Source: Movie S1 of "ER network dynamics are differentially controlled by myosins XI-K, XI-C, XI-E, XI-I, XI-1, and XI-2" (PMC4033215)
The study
The authors transiently express motor-less tail domains of class XI myosins in tobacco (Nicotiana tabacum) leaf epidermal cells, film the ER by confocal microscopy, and use persistency mapping to pick out its more static parts.

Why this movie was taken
It is the control, a cell expressing only the ER marker GFP-HDEL (green) and no myosin tail. It shows the outermost cortical ER of a leaf epidermal pavement cell. Four labelled panels show the same field: Original, Tubules, Cisternae, Punctae. Magenta in the last three marks elements that the image analysis classed as highly persistent (present for more than about 23 s of the recording); cisternae are areas larger than 0.3 µm², punctae smaller. In the first frame the magenta is on black; in the last it is over the green ER. Methods give 50 frames per 80 s (about 1.6 s apart); no clock is printed. Scale bar 10 µm.

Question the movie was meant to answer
How does the ER network behave over time without a myosin tail, and which parts, if any, stay in place?

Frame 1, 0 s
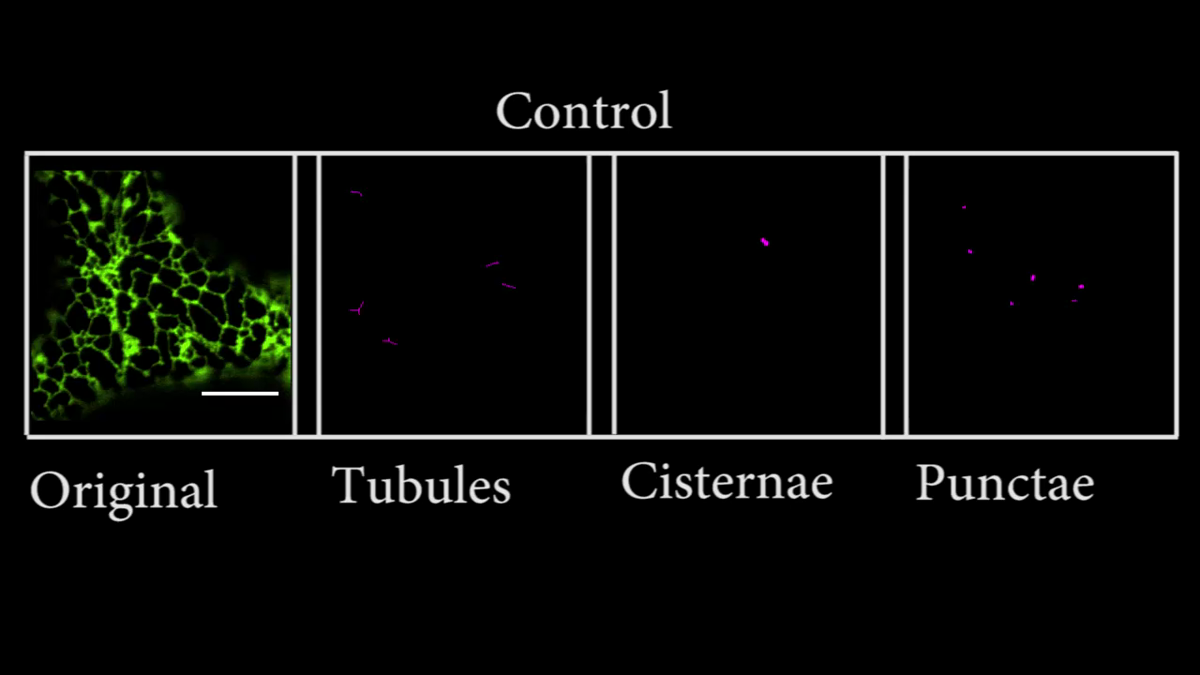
The ER in this tobacco pavement cell lies as a thin network in the cortical cytoplasm, pressed between the plasma membrane and the large vacuole. GFP-HDEL is retained in the ER lumen, so it reports where the compartment is. Narrow tubules meet at three-way junctions and enclose polygons up to a few micrometres wide, while brighter, filled patches, probably small cisternae or crowded tubules, are concentrated along one strand-like tract and toward one end of the visible cortex.

In plant cells generally, class XI myosins moving on actin drive much of the ER's tubule growth, sliding and luminal flow, whereas reticulons and RHD3-type fusion proteins help shape tubules and join them. Some points stay put, and other work links these to ER–plasma membrane contact sites (PMC5100027). A motor-less myosin tail should interfere with this motility; this cell has none, so it sets the baseline.

At this moment the network is intact and open. The persistency maps summarise the recording rather than this instant: they retain only five short tubule pieces, two of them branched like junctions, one cisterna and six punctae. By that strict test most of the network must shift, if only by about a tubule's width, within about 23 s. How far it moves, and whether it keeps its layout, one frame cannot show.

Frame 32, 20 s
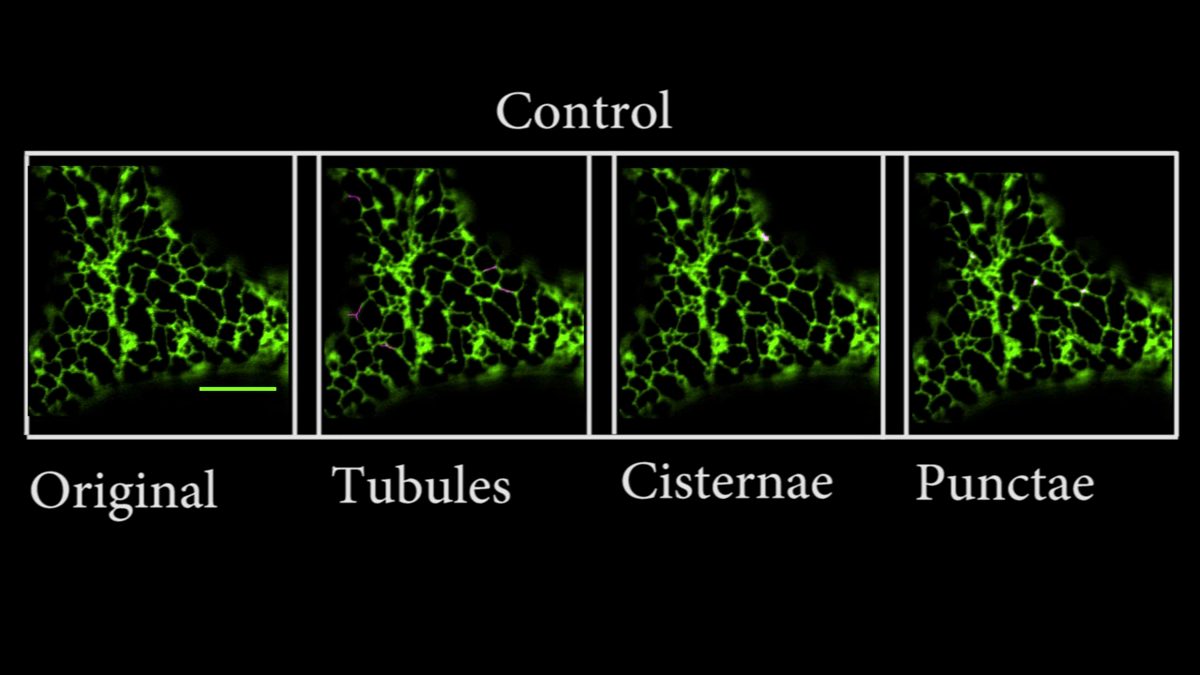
The ER has not visibly changed: the network here is the same image as at 0 s, now with the persistency map laid over it. The recording therefore starts moving only from this point, and nothing can be said yet about remodelling. Images of it are about 1.6 s apart, although the labels space them by 1.25 s, so I use the labels to name moments and give durations in recording time.

The fixed elements prove to be parts of the network. Two straight tubule pieces form polygon sides, a branched piece sits at a three-way junction near the network's margin, the cisterna lies at its edge, and several punctae fall on or beside junctions. A few short tubules end blindly inside polygons; they could be growing or retracting, which one image cannot settle.

Such elements may be points where the ER is held while myosin-driven tubules remodel between them. In tobacco-relative leaves, the contact-site protein SYT1 does concentrate in stable spots along stationary tubules and cisternae (PMC5100027), but neither anchors nor actin are labelled here. The marks' fixed pattern is not evidence of stability in itself, since one map summarises the whole recording.

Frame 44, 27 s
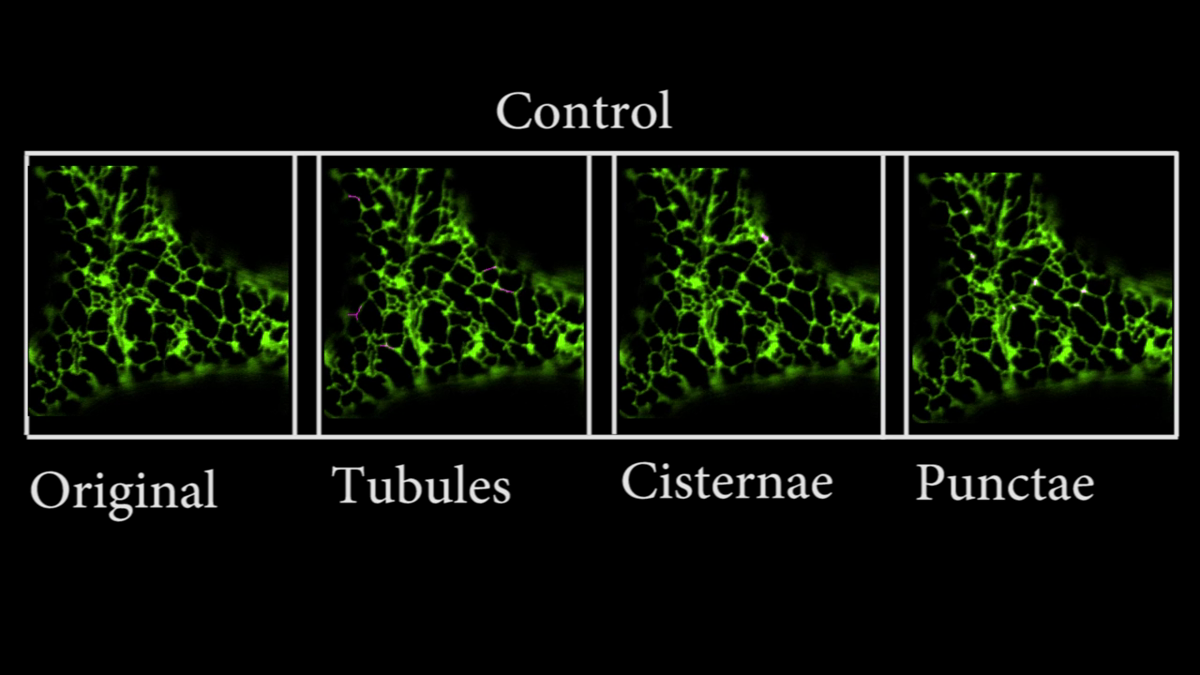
The ER remodels unevenly: it is fast along the strand-like tract and at the network's edges, and slow in the polygons between. Over about 10 s the tract's crowded middle loosens into roughly parallel tubules and small meshes beside a large, rounded polygon. Near one margin, ER gathers beside the persistent cisterna and in the last second or two opens into small loops, while the cisterna's bright spot stays put. Dense ER at the tapering end also gives way to clearer polygons.

Meanwhile, the polygons carrying the two straight persistent tubules and neighbouring punctae barely change shape, and so do the polygons on the far side of the tract. This supports local fixation more directly than the summary map does, though low local pulling force would look similar.

The tract probably follows actin bundles where myosins move ER and cytoplasm, but neither is labelled. Some ER at the hazy margins may simply have entered the focal plane, so its appearance need not mean new tubule growth.

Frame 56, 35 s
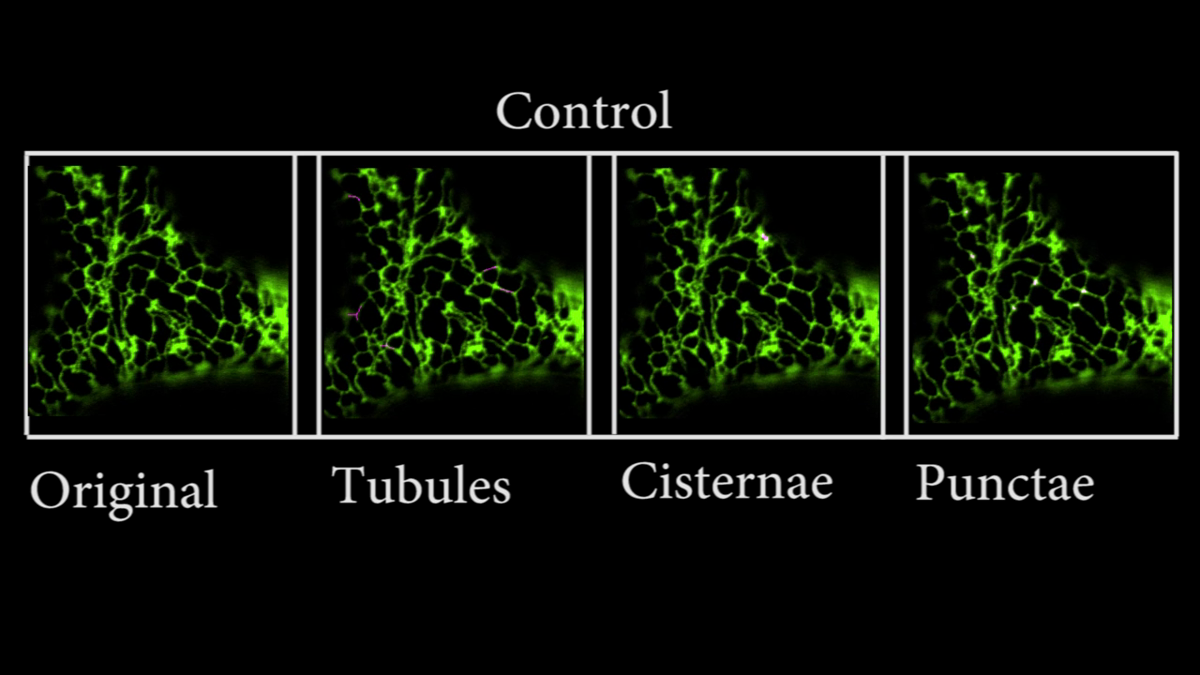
The ER shifts its mass within the cortex while the quieter polygons hold their form. At the tapering end, dense ER builds up from about 30 s and by 35 s fills the meshes there, so the clearing noted at 27 s was temporary. The nearby polygons stay sharp, which argues against a whole-field focus change. A bulge of streaming cytoplasm may be carrying ER in, although the hazy part of this mass probably lies deeper.

Along the tract, the opposite happens: the filled patch in its middle thins into small meshes and long, roughly parallel tubules, and long tubules arch from it toward the persistent cisterna and the stable polygons. A bright patch at the tract's lower end swells near 32 s, then breaks up, so filled ER here lasts only seconds.

The two straight persistent tubules and their junctions barely move, and the cisterna's marked spot stays occupied as ER around it reshapes. This fits local tethering amid probable actin–myosin-driven flow, neither of which is labelled.

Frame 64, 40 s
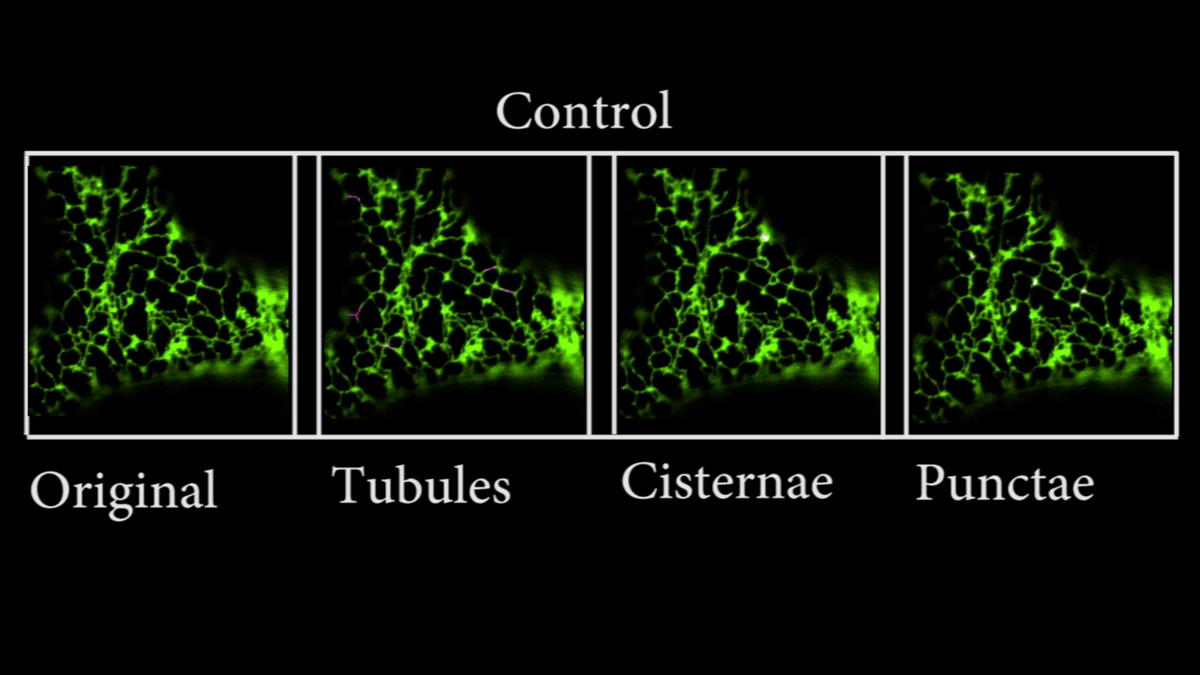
The tract now bundles its ER and then lets it loosen, within about 6 s. By 37 s the tubules that fanned toward the persistent cisterna draw together at a node on the tract, and ER below it packs into a thick strand. By 40 s that strand has opened into a chain of small meshes, and mainly one slender tubule links the node to the cisterna. Tubules probably slide along shared actin tracks and merge, although overlapping tubules could look the same.

Near the tract's lower end, long paired tubules give way to smaller meshes by 40 s, so the network gains junctions there. New bridging tubules, probably joined by RHD3-type fusion, would explain this.

The cisterna's marked spot remains as its attached tubules thin out, and the neighbouring stable polygons keep their junctions, including one tiny loop. That persistence despite changing connections strengthens the case for local tethering. Dense ER at the tapering end keeps reshaping without clearing.

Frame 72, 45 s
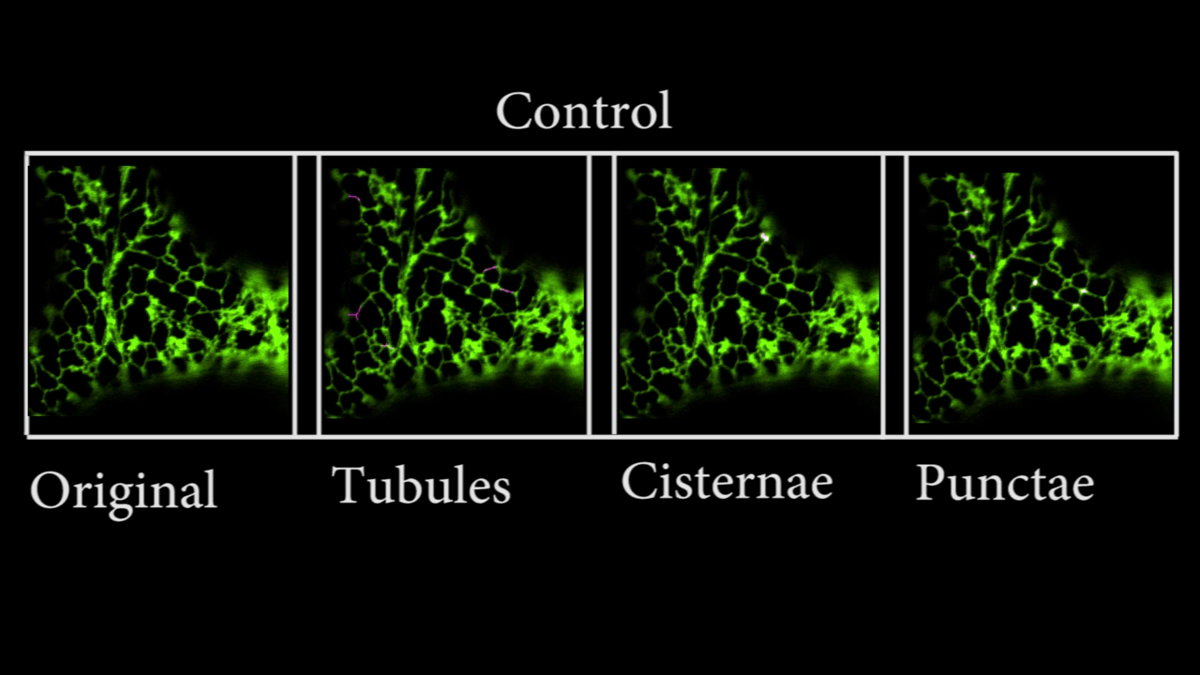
The tract's ER bundles again, so the loosening at 40 s was brief. From about 42 s, tubules and small meshes below the node draw together, and by 45 s they form a nearly continuous cable. Above the node, the thin tubule running toward the margin also becomes a thicker, straighter strand. Myosins probably gather and slide ER along a shared actin bundle, although overlapping tubules arriving in the focal plane could add to the thickening.

At the tapering end, the packed ER becomes a ragged lattice and spreads into neighbouring polygons, where clear meshes give way to fine, crowded tubules. Moving cytoplasm may be carrying this ER in.

The persistent cisterna's surroundings shrink and blur, but a bright spot remains at its mark. One persistent tubule beside the tract's lower end still seems occupied while its neighbours reorganise. Its location argues somewhat against weak pulling as the only reason elements persist and favours tethering, although no anchor is labelled.

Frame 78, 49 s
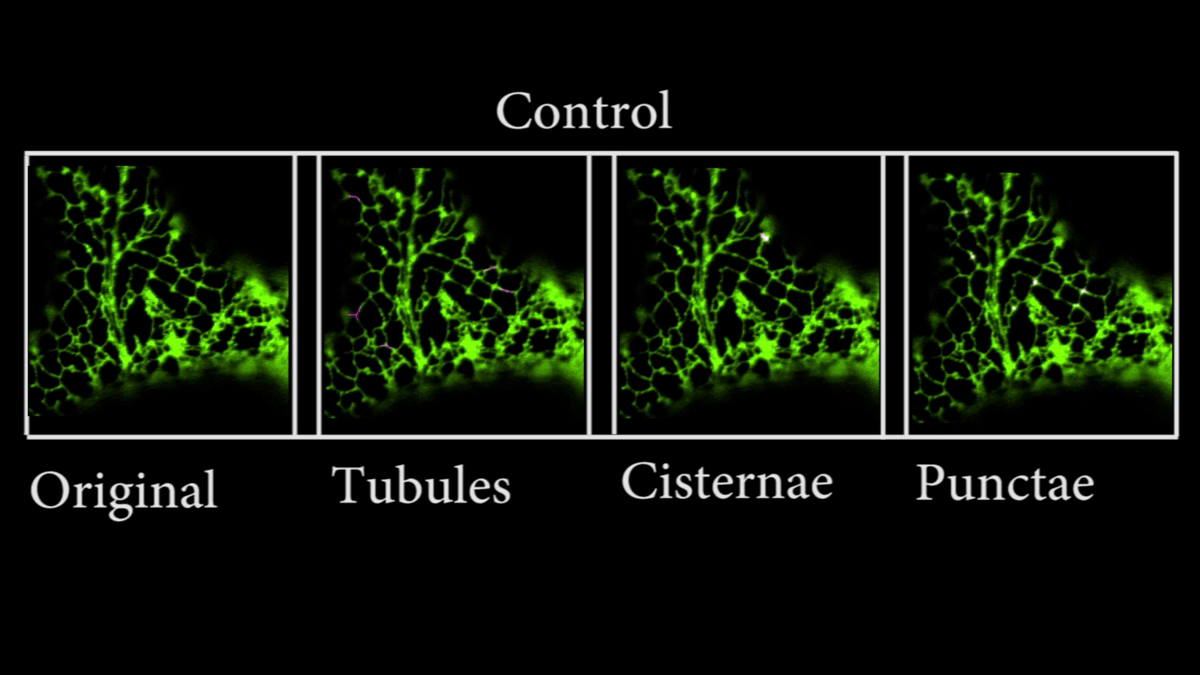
The ER gathers into a cisterna-like sheet near the cell's lower margin while the tract's cable splits again. A ragged patch there, roughly fixed in position, thickens from about 46 s and by 49 s is a compact star with tubules radiating from its points. Tubules have probably converged and merged into a sheet, although tightly packed tubules below the resolution limit would look the same. It is far larger than the marked persistent cisterna yet carries no mark, so size alone does not make ER persistent.

A smaller patch beside the tract disperses into fine tubules by 47 s. The cable then opens into long, nearly parallel tubules that meet at a bright node at its base, as expected if several ER strands share one actin route. At the tapering end, packed ER draws into thicker strands around clearer, elongated meshes, suggesting continued flow. The polygons with the two straight persistent tubules still keep their junctions, only micrometres from this reorganisation, again favouring local tethering.

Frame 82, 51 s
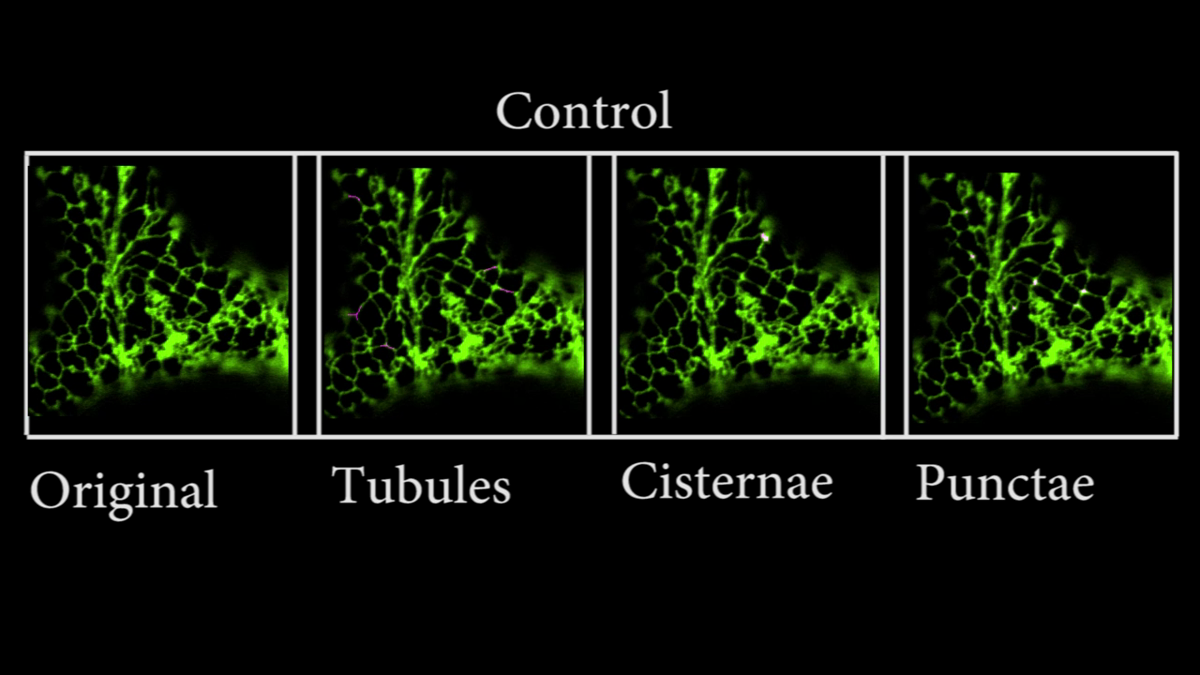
The tract's ER regroups again within about 3 s, with the thickening now centred on and above the node. ER first gathers at the node, then the strand above it broadens, while the long parallel tubules below draw into a narrower bundle. The bright node at the base also swells into a lacy patch. ER probably slides along a shared actin route and piles up locally, but these views are too far apart to give a direction of flow.

The star-shaped sheet loses its distinct arms and becomes a lumpy, elongated mass, so its outline lasts only seconds even though the patch stays in place. At the tapering end, the dense ER near the upper edge thins, and the clear, elongated meshes are subdivided by crowded tubules, probably through flow and new junctions.

Between the node and the stable polygons, curved tubules now enclose a small new mesh. The adjoining polygons keep their junctions and straight tubules, so remodelling stops sharply at their border, consistent with local tethering.

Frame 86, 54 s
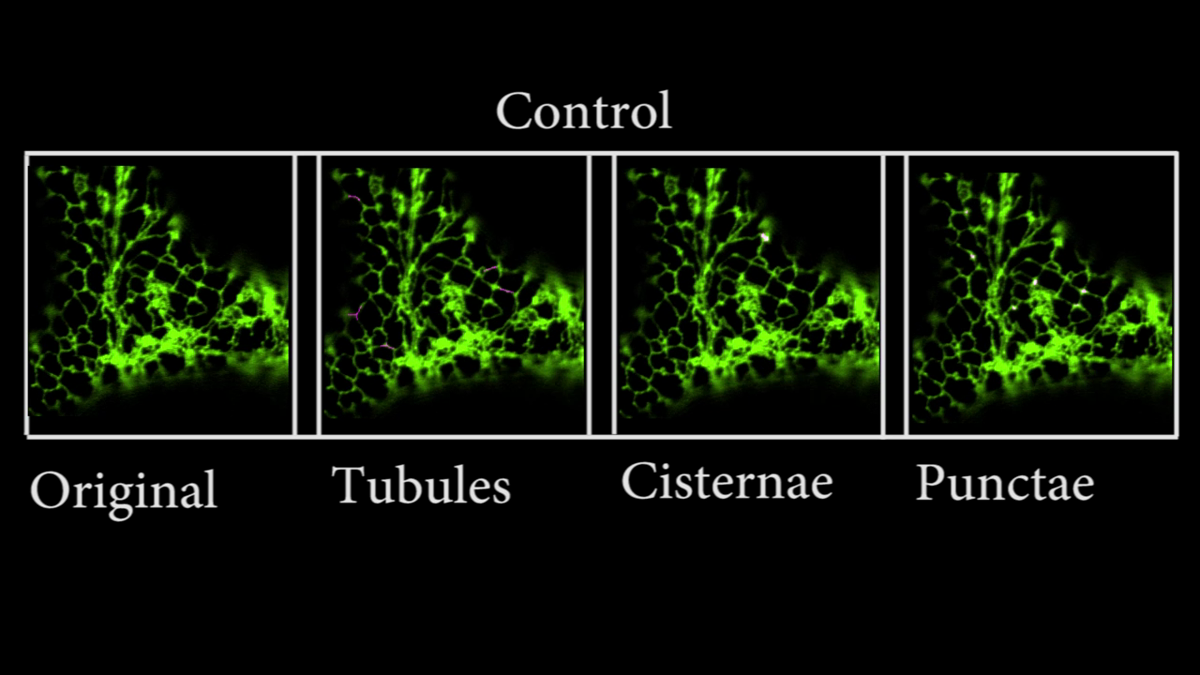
The ER that packed the tapering end is now moving along the lower margin toward the tract's base, as a belt. By 52 s the star-shaped patch has flattened, and several nearly parallel strands run from it toward the tapering end. By 54 s those strands have broken into clumps and small meshes, the patch has opened into a lacy one, and bright ER fills most of the gap to the base.

The order of filling gives the direction. Signal at the tapering end peaked near 42 s and has since fallen by about a quarter, while the belt and then the base brightened; the dense front advances at roughly 1 µm/s. In other plant cells, bulk ER flow driven by actin and myosin XI-K moves dense, reticulate strands at up to 1.35 µm/s (PMC7094074), so the same process probably acts here, though neither is labelled. The visible cortex also holds about a third more signal than at 31 s, so some ER has come from outside this field or focal plane. The patch's rapid opening favours crowded or perforated ER over one solid sheet.

The tract's broad upper strand splits into parallel tubules by 54 s. ER packs more tightly beside the stable polygons, yet their junctions, straight tubules and the cisterna's marked spot hold, again favouring local tethering over a lack of nearby motion.

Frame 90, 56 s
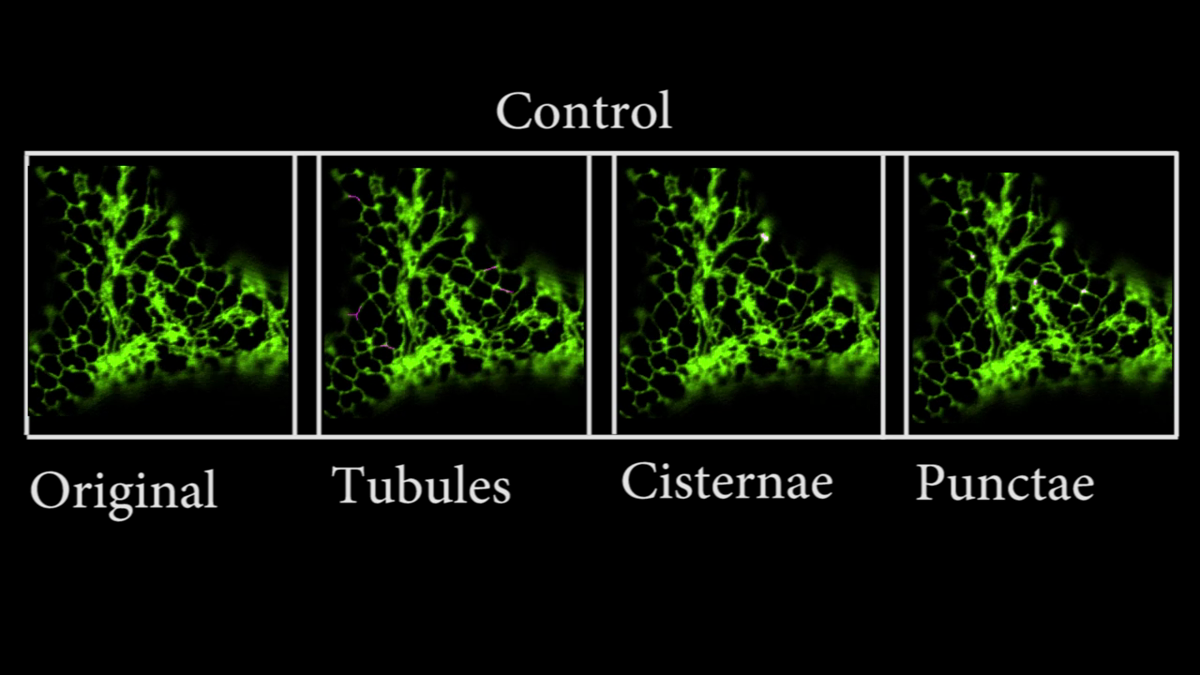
The ER piles into the tract's base as the belt that feeds it thins, and the ER beside the stable polygons is drawn from a lacy patch into a strand. Signal at the base rises by about another quarter by 56 s while the belt's falls, which continues the transfer toward the base. The mass there is split by many small gaps, further evidence for crowded tubules or perforated sheet.

By 55 s the patch beside the stable polygons has narrowed and elongated, and by 56 s it runs from a persistent punctum down to the belt. The punctum stays occupied as the ER hanging from it is reshaped, as expected if membrane is pulled against a tether, though neither anchor nor pulling force is visible. The adjoining polygons and straight tubules again hold.

On the tract, the upper strand thickens into a bright patch at 55 s, then opens into small meshes by 56 s as ER fills the node below. Membrane may have slid down a shared actin route, but local crowding at each site would look similar. At the tapering end, a dense patch disperses and roughly parallel tubules stretch toward the belt, probably aligned by flow.

